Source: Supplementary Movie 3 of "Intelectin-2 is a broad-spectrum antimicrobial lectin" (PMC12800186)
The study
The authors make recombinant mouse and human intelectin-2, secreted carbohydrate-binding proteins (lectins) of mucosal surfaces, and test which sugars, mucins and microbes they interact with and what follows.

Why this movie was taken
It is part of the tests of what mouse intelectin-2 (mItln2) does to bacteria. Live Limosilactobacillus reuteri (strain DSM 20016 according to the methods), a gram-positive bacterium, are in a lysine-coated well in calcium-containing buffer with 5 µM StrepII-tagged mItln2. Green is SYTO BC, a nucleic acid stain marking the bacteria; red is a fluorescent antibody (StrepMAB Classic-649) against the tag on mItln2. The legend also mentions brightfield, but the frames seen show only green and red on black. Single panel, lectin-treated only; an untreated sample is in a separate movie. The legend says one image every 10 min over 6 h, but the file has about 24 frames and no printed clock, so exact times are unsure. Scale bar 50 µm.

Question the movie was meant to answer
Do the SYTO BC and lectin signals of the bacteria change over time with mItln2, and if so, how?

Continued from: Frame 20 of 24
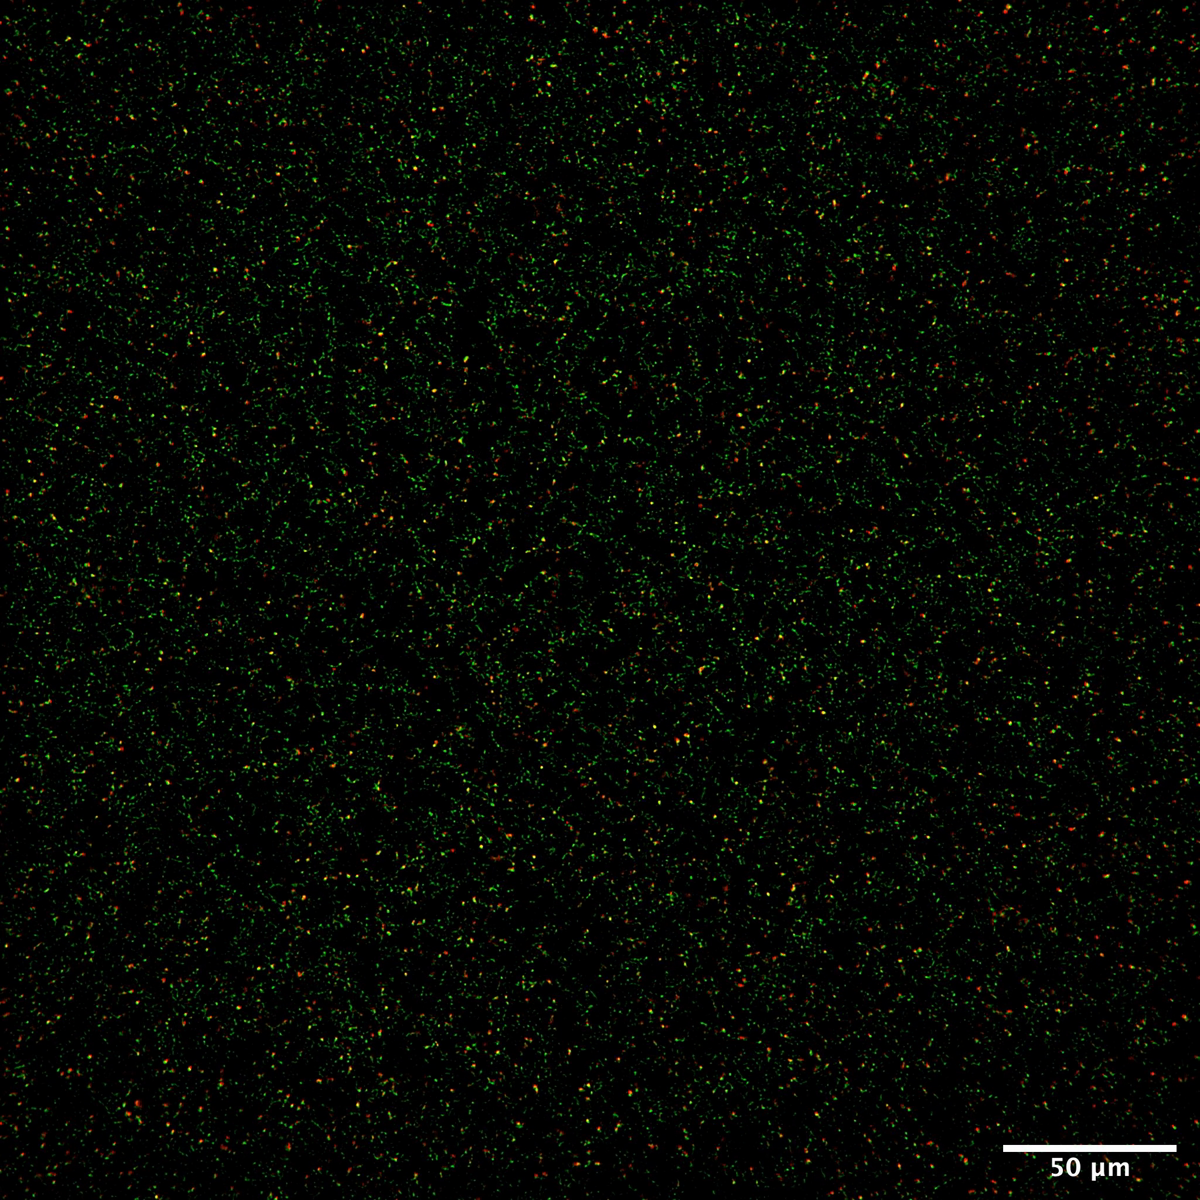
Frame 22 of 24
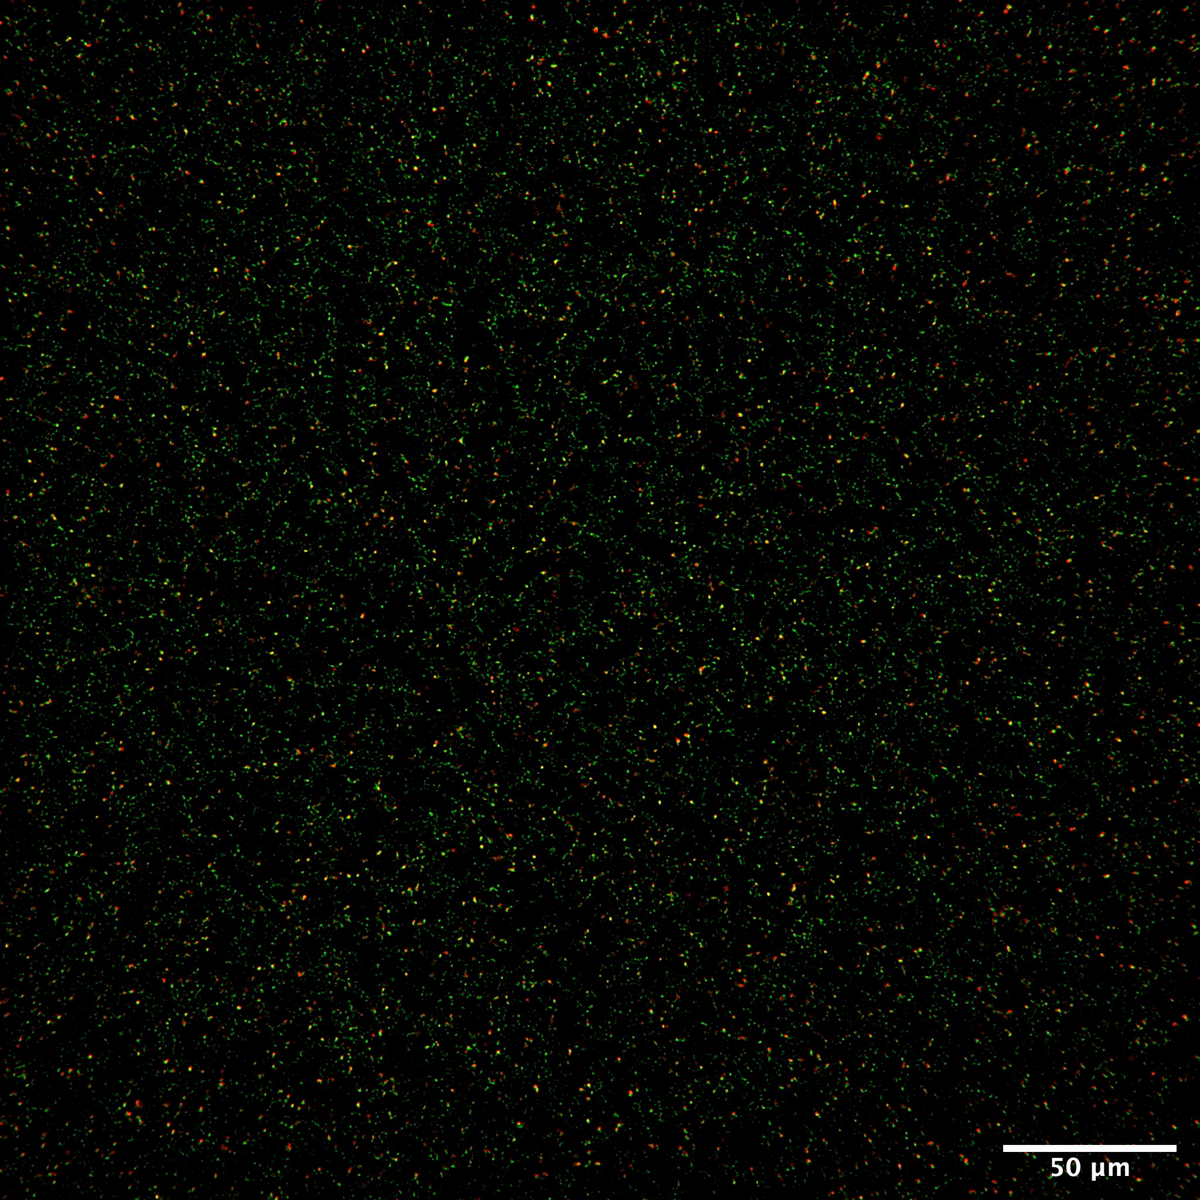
MItln2 stays on the same minority of *L. reuteri*, while the lectin-negative majority shows a modest drop in nucleic acid signal. SYTO BC is almost level at first, then within the last frame step it falls by nearly a tenth in these rods, similarly in all parts of the field, and they stay in their places. Earlier dips of this kind reversed, so a slight focus change remains the likeliest cause. Bleaching should be more gradual, and leakage would be expected to empty cells at different moments rather than dim so many together. Whether the stain returns will help separate these.

Tag antibody holds nearly constant through the dip, and many lectin-bearing cells keep strong SYTO BC, so the loss still does not follow detectable mItln2. The plateau in binding therefore continues without a matching wave of lysis, though lectin below detection or damage too small to release nucleic acid cannot be excluded.

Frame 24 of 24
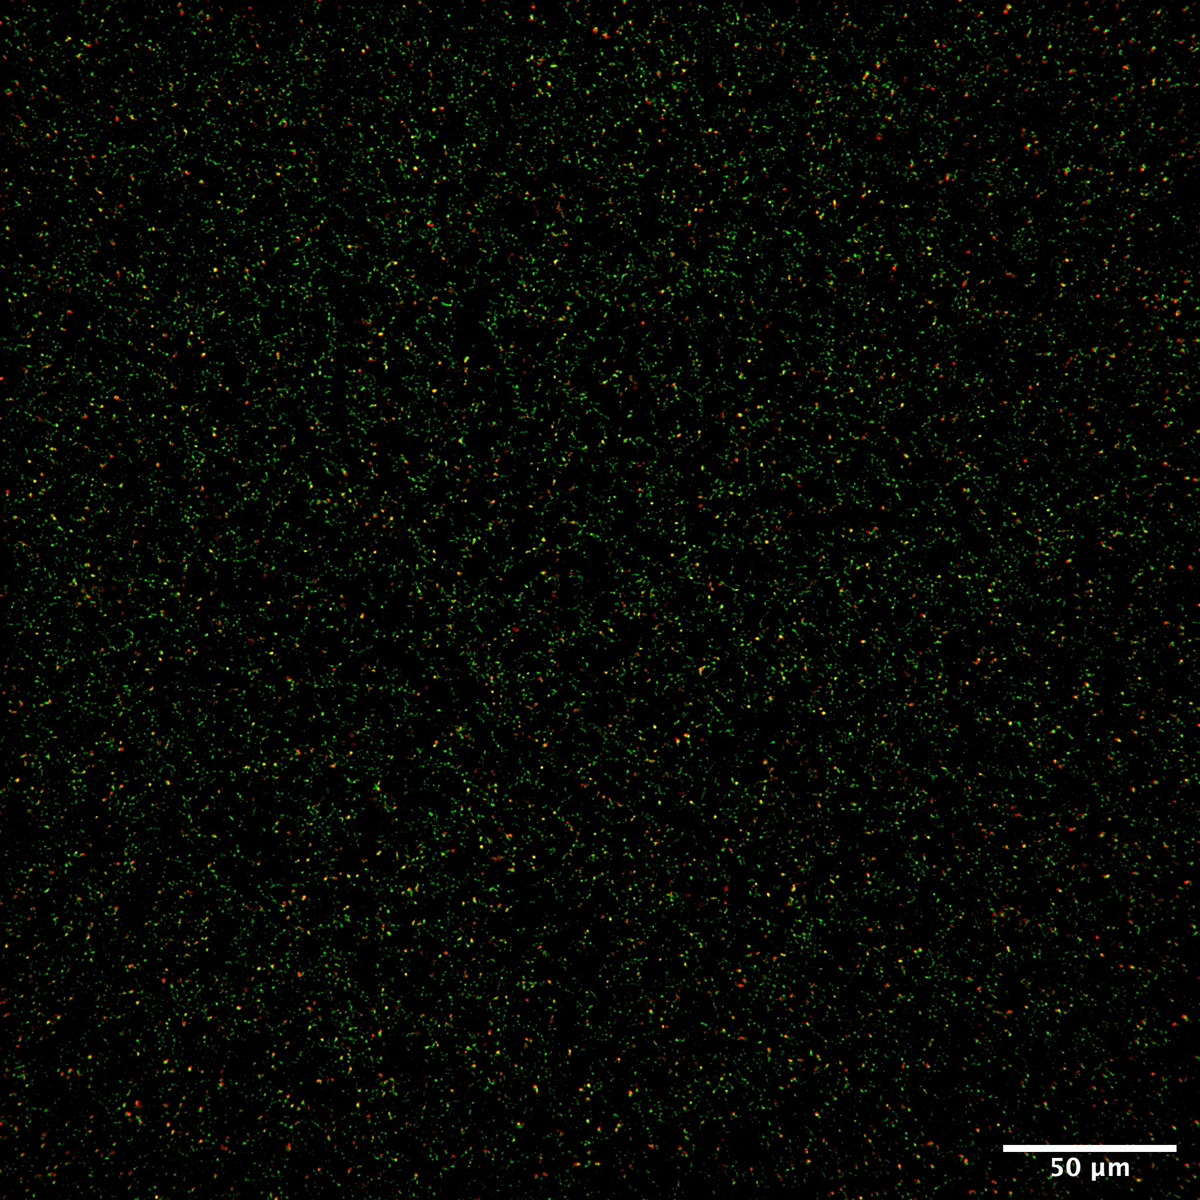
The *L. reuteri* that dimmed have not lost their nucleic acid. SYTO BC begins to return in the very next frame step and by the end is back to its level before the dip, in the same lectin-negative rods and files, which sit where they were. Lysed cells could not regain released DNA and RNA this way, so the recovery supports my reading of the last dip as a focus change.

mItln2 remains on the same minority of sites. Tag antibody weakens by only a few percent as SYTO BC recovers, which is poor evidence for lectin release. Hardly any marked body has lost its stain since the lectin became widespread. The movie therefore ends with lasting, uneven lectin, partly on resident rods and partly on bodies that joined the layer, and without clear lysis or gathering of the anchored bacteria. Membrane damage that leaves nucleic acid inside could still have killed cells, and SYTO BC cannot report that. The untreated sample gains no lectin-like spots but also loses some SYTO BC, so testing for killing needs a viability readout in both.

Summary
Intelectins bind exposed microbial sugars in a calcium-dependent way, and their several sites per molecule favour lasting attachment. Here mItln2 meets *L. reuteri* held on a lysine coat. Times are approximate: I give 10-min spacing first, then 24 frames spread over 6 h.

Through frame 7 (about 1 or 1.5 h), the bacteria keep their nucleic acid while only scattered cells and one branched clump carry detectable lectin. By frame 9 (about 1.3 or 2 h), over a thousand tag-antibody spots have appeared. Some lie on resident cells; others are bodies, many containing SYTO BC, at places that held no stained cell. Numbers climb through frame 11 (about 1.7 or 2.6 h), then slowly level off near 2,000 and hold to the end (about 3.8 or 6 h), probably because accessible sites are filled or free reagent or settling cells run out.

SYTO BC swings with focus: brightfield of part of this field (Supplementary Movie 2) loses rod contrast in frames 2, 7 and 8, when the stain looks strongest. Resident rods stay in place, and large aggregates do not form.

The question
Partly answered. Yes, the mItln2 signal changes: it is sparse in frames 1 and 5, much more widespread by frame 10, and nearly unchanged in frames 17 and 24. At the end about a fifth of stained bodies carry clear lectin. About 14% of the original rods coincide with lectin, against roughly 9% expected by chance, so coating of resident cells is only part of the rise.

SYTO BC also changes, but differently by cell. Lectin-negative original rods lose about half their signal from frame 8 to 9 and end about 40% below frame 5, though no lower than frame 1. Rods that coincide with lectin do not end below frame 5, and new stained bodies keep the whole-field total from falling. Focus explains the swings. Against frame 3, where brightfield contrast was similar, lectin-negative rods end about a third lower; untreated rods (Supplementary Movie 1) lose about a fifth. Some leakage remains possible, as do bleaching and focus, but the loss does not follow detectable lectin, and killing is not shown.

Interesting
First, mItln2 marks some bacteria while close neighbours stay unmarked. Surface glycans or wall integrity may differ between genetically similar cells, or cells coated in suspension may bind lectin better than cells pressed to the lysine. I am fairly sure of the unevenness, less of its cause. Sorting marked and unmarked cells, then comparing wall glycans and propidium iodide entry, would test this.

Second, lectin appears abruptly after a long delay. Brightfield shows refractile bodies gathering over several earlier frames, so settling of lectin-coated cells or aggregates, partly revealed by a focus change, now seems likelier than sudden cooperative binding. My confidence is moderate. The untreated sample shows no such tag-antibody spots. Focus-stabilised z-stacks with directly labelled lectin at several doses would settle it.

Third, roughly one lectin site in seven has clearly more lectin than SYTO BC signal, while many others have strong SYTO BC. The former may be emptied cells or protein deposits; the latter could be intact or permeable. I am confident of the mixture, not its meaning: hardly any marked site loses its stain after frame 10. A membrane dye and propidium iodide, followed cell by cell, would show whether lectin precedes damage.

